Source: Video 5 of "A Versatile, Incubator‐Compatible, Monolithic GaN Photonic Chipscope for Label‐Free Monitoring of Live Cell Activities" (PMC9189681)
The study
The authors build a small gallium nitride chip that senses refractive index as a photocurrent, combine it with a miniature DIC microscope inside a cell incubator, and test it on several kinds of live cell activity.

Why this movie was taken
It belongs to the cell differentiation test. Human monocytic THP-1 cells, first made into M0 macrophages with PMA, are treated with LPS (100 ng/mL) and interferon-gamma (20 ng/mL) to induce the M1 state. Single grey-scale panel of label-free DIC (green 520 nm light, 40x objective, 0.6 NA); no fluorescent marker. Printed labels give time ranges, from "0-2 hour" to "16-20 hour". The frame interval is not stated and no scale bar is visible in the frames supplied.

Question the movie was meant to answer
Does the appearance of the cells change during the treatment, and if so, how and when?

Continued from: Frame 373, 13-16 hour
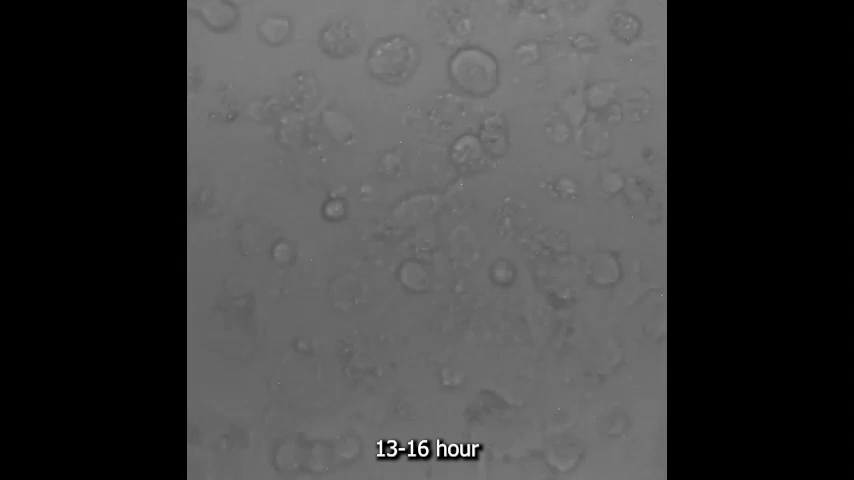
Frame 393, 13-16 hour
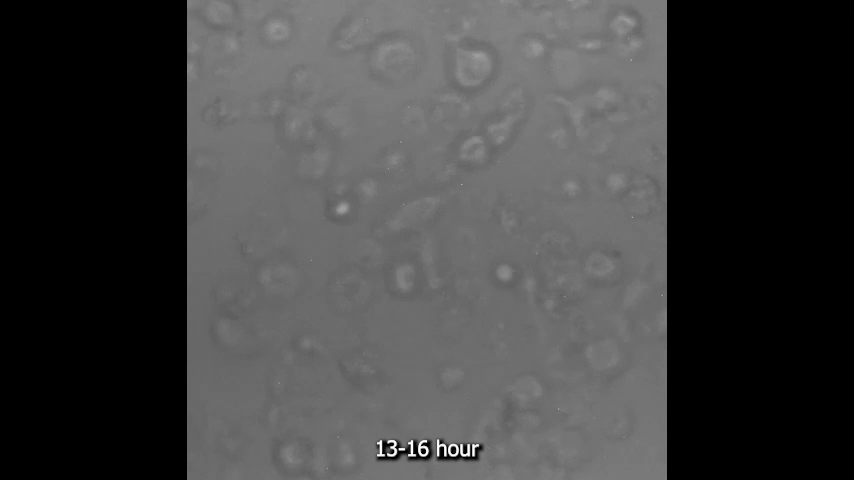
The right-hand member of the touching pair is cycling through arching, compaction and directed extension while its partner stays put. It first arches over the partner's side, pulls into a compact granular body, then sends irregular lobes outward and ends as a long taper pointing up and to the right. Actin-driven protrusion, followed by myosin II retraction and re-extension away from the contact, would explain this sequence. The partner becomes rounder, and the curved internal feature it shows at the end could be a fold or a focus effect; neither division nor uptake is shown.

The large top cell narrows upward, rounds, then forms a small corner, so its probing remains reversible. The granular cell near the top elongates again beside the large granular cell. The broad, tailed cell and the triangular cell persist, further supporting lasting adhesion, though the tail becomes fainter.

Bright centres and fading granules spread across the field with defocus, so they reveal neither granule loss nor a coordinated M1 switch.

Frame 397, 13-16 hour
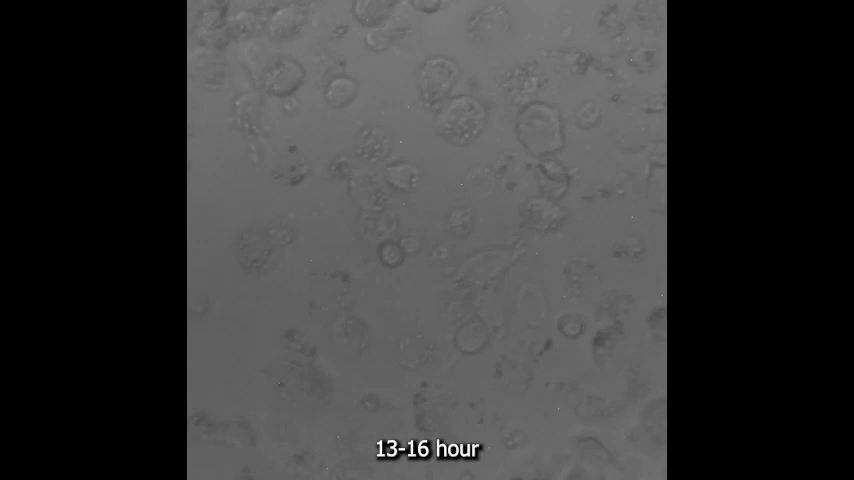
The pair beneath the large top cell keeps rearranging its contacts. Its right-hand member compacts just before the field shifts, but a small granular body stays where its tip had been, so the long taper I described may have included a second cell. After the shift, the two members lie side by side as dark-edged bodies; then the probable right-hand cell sits between its rounder partner and the large top cell, touching both. Protrusion, myosin contraction and changing adhesion could produce this, but its internal fold shows neither division nor uptake.

The large top cell goes from oval to rounder to angular, so probing resumes. The granular cell above the large granular cell ends rounder and against it. The broad cell persists with a clear tail, supporting stable adhesion and making its earlier fading a focus effect.

Neighbours jump together during refocusing, so that displacement is not migration, nor are sharper granules evidence of M1 maturation.

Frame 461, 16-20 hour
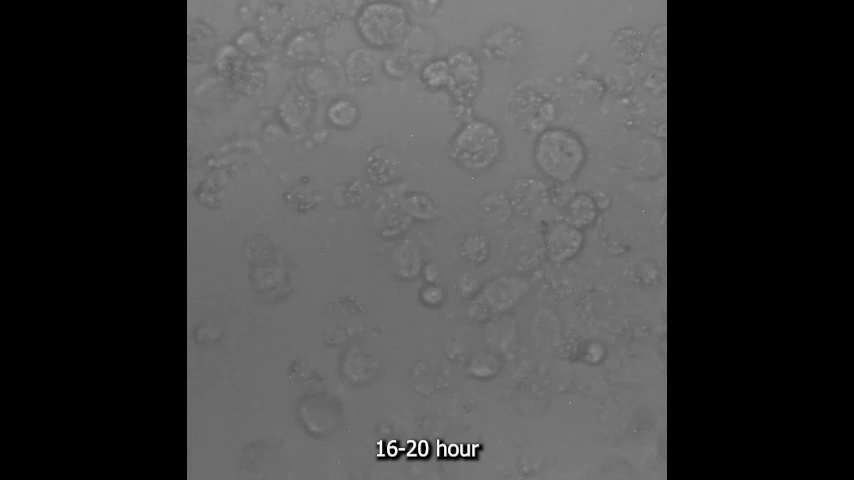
The cells continue to remodel one by one into the 16-20 hour segment, with enough landmarks carried over to match them. The granular cell above the large granular cell first rounds up, then throws out a granular arm sideways and pulls it back. Late on, a compact cell sits against it and a beaded strand runs down to the large cell. The strand could be a thin process or a retraction fibre carrying vesicles, but neither transfer between cells nor division is shown.

Beneath the large top cell, the right-hand pair member thins into a granular column, reaches toward a small outer neighbour, then compacts into a small round body, fitting actin extension followed by myosin II retraction. The large top cell points briefly toward the pair and largely rounds again.

At upper left, a round granular cell ends as a fainter oval while its small neighbour stays sharp and round, suggesting flattening, though differing heights could contribute. The broad cell persists, supporting stable adhesion. M1 identity remains untested.

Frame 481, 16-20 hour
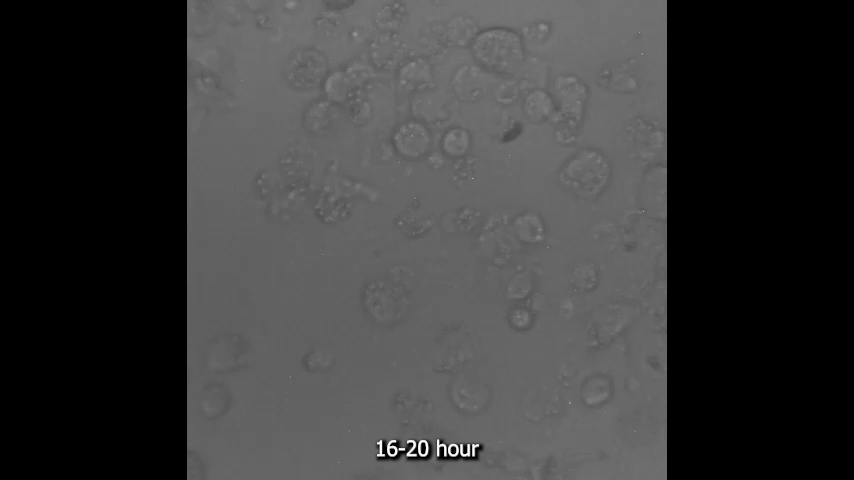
Rounding still competes with spreading late in treatment. The granular cell beside the sharp round cell reverses the flattening I suggested: it draws to a point on one side, then becomes round and firmly outlined. Its neighbour keeps its shape, so this is probably real retraction by myosin II after adhesions release.

The beaded strand to the large granular cell was also temporary. The granular column above stretches toward that cell, compacts with a clear gap, then lengthens again, favouring a reversible process over a lasting bridge. Its compact companion moves away and returns, so their contact is also reversible.

To the left, a granular cell group keeps a tapering arm, probably exploratory adhesion. A newly visible granular cell with a dark edge gives way to a small, dense body; contraction, death or overlap could explain that.

The whole field moves together, which is not migration. Individual remodelling persists, without a uniform M1 shape change.

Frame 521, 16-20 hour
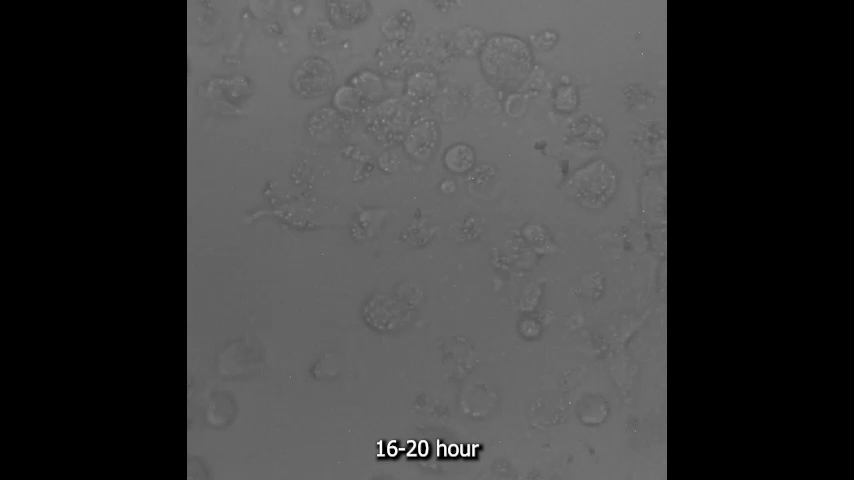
Some cells now spread into long, thin shapes even as others stay compact, so late treatment still brings divergence rather than a uniform change. In the granular group on the left, the cell with the tapering arm thins, bunches up, stretches back against its neighbour, then separates as a small granular body with a faint fan, while the neighbour ends as a flat spindle with fine processes at both ends. This fits actin-driven extension held by new adhesions, the clearest elongation in this segment, though earlier spindles retracted.

The granular cell beside the sharp round cell changes shape without moving off: it becomes an upright oval late on and its rim softens in the last frame, but the two centres stay about the same distance apart throughout. The column's compact companion crosses to a small round cell under the large top cell, then returns, becoming angular, tapered and finally box-shaped. This shuttling favours active crawling with brief contacts.

The small dense body disappears by the next frame, so it probably detached. Near the end two small dark bodies sweep quickly past the attached cells side by side, more like particles or dead cells in flow than crawling. M1 identity remains untested.

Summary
PMA activates protein kinase C, turning THP-1 monocytes adhesive and macrophage-like. LPS through TLR4/NF-κB and interferon-gamma through STAT1 then induce M1 genes; this is known from other work, as DIC shows only form.

At 0-2 hours most cells were round, a few were large and granular, and some extended processes that they soon withdrew. At 2-8 hours spindle-shaped, broad and granular cells appeared alongside round ones; some spindles rounded up again, while a pale band lasted. At 8-10 hours and early in 10-13 hours, dark granular bodies streamed past attached cells in one direction, two of them keeping their spacing, so flow probably carried them. One dark cell moved more slowly on its own course at 10-13 hours, touched a small round cell and went on at 13-16 hours. At 13-16 hours a touching pair rearranged repeatedly while a few broad cells kept their shape. At 16-20 hours a flat spindle with fine end processes formed beside cells that still rounded up.

Actin protrusion, myosin II contraction and changing adhesion probably drove the shape cycles. The cells diverged individually, without a shared switch.

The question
The movie answers partly. Cell appearance does change: the mostly round population at 0-2 hours is more varied at 2-8 hours, with broad, elongated and coarsely granular cells, and the 16-20 hour frame shows a thin spindle, granular cells and persistent round cells. Within segments, individual cells extend and retract, and a few crawl.

The timing of any lasting population change is unclear. The patch or focus changed between 0-2 and 2-8 hours and between 8-10 and 10-13 hours, the field also jumped within segments, and refocusing reveals flat cells and granules. The paper lists this as its M0-to-M1 movie, but no untreated control or M1 marker is shown. Its PMA movie already shows spindles, large granular cells and withdrawn processes by mid-course and ends mostly round, so these forms cannot be assigned to M1 induction.

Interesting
1. Neighbours under the same treatment behave differently: at 16-20 hours one cell becomes a flat spindle while others stay compact, and at 8-13 hours some dark bodies are carried past cells that hold on. This could reflect uneven PMA priming, adhesion or survival. I am fairly sure of the diversity, not its cause. Track single cells with a viability dye, then stain for CD11b and CD80, with PMA-only controls and a gentle wash to test attachment.

2. Many cells extend and then retract, including the spindle at 2-8 hours and the large top cell at 10-16 hours; cells in the PMA movie do so too. Adhesions may be too weak to hold protrusions. I am confident of the reversibility, less of the mechanism. Image LifeAct and paxillin at fixed focus, vary the substrate coating and inhibit myosin II with a non-phototoxic blebbistatin derivative.

3. Cells make brief contacts, and a beaded strand temporarily spans two cells at 16-20 hours. It could be a retraction fibre, a nanotube or an overlapping process; in the PMA movie a slender cell body also briefly spans two large cells. Confidence is low. Label membranes of two mixed populations in different dyes and look for transfer in confocal stacks.

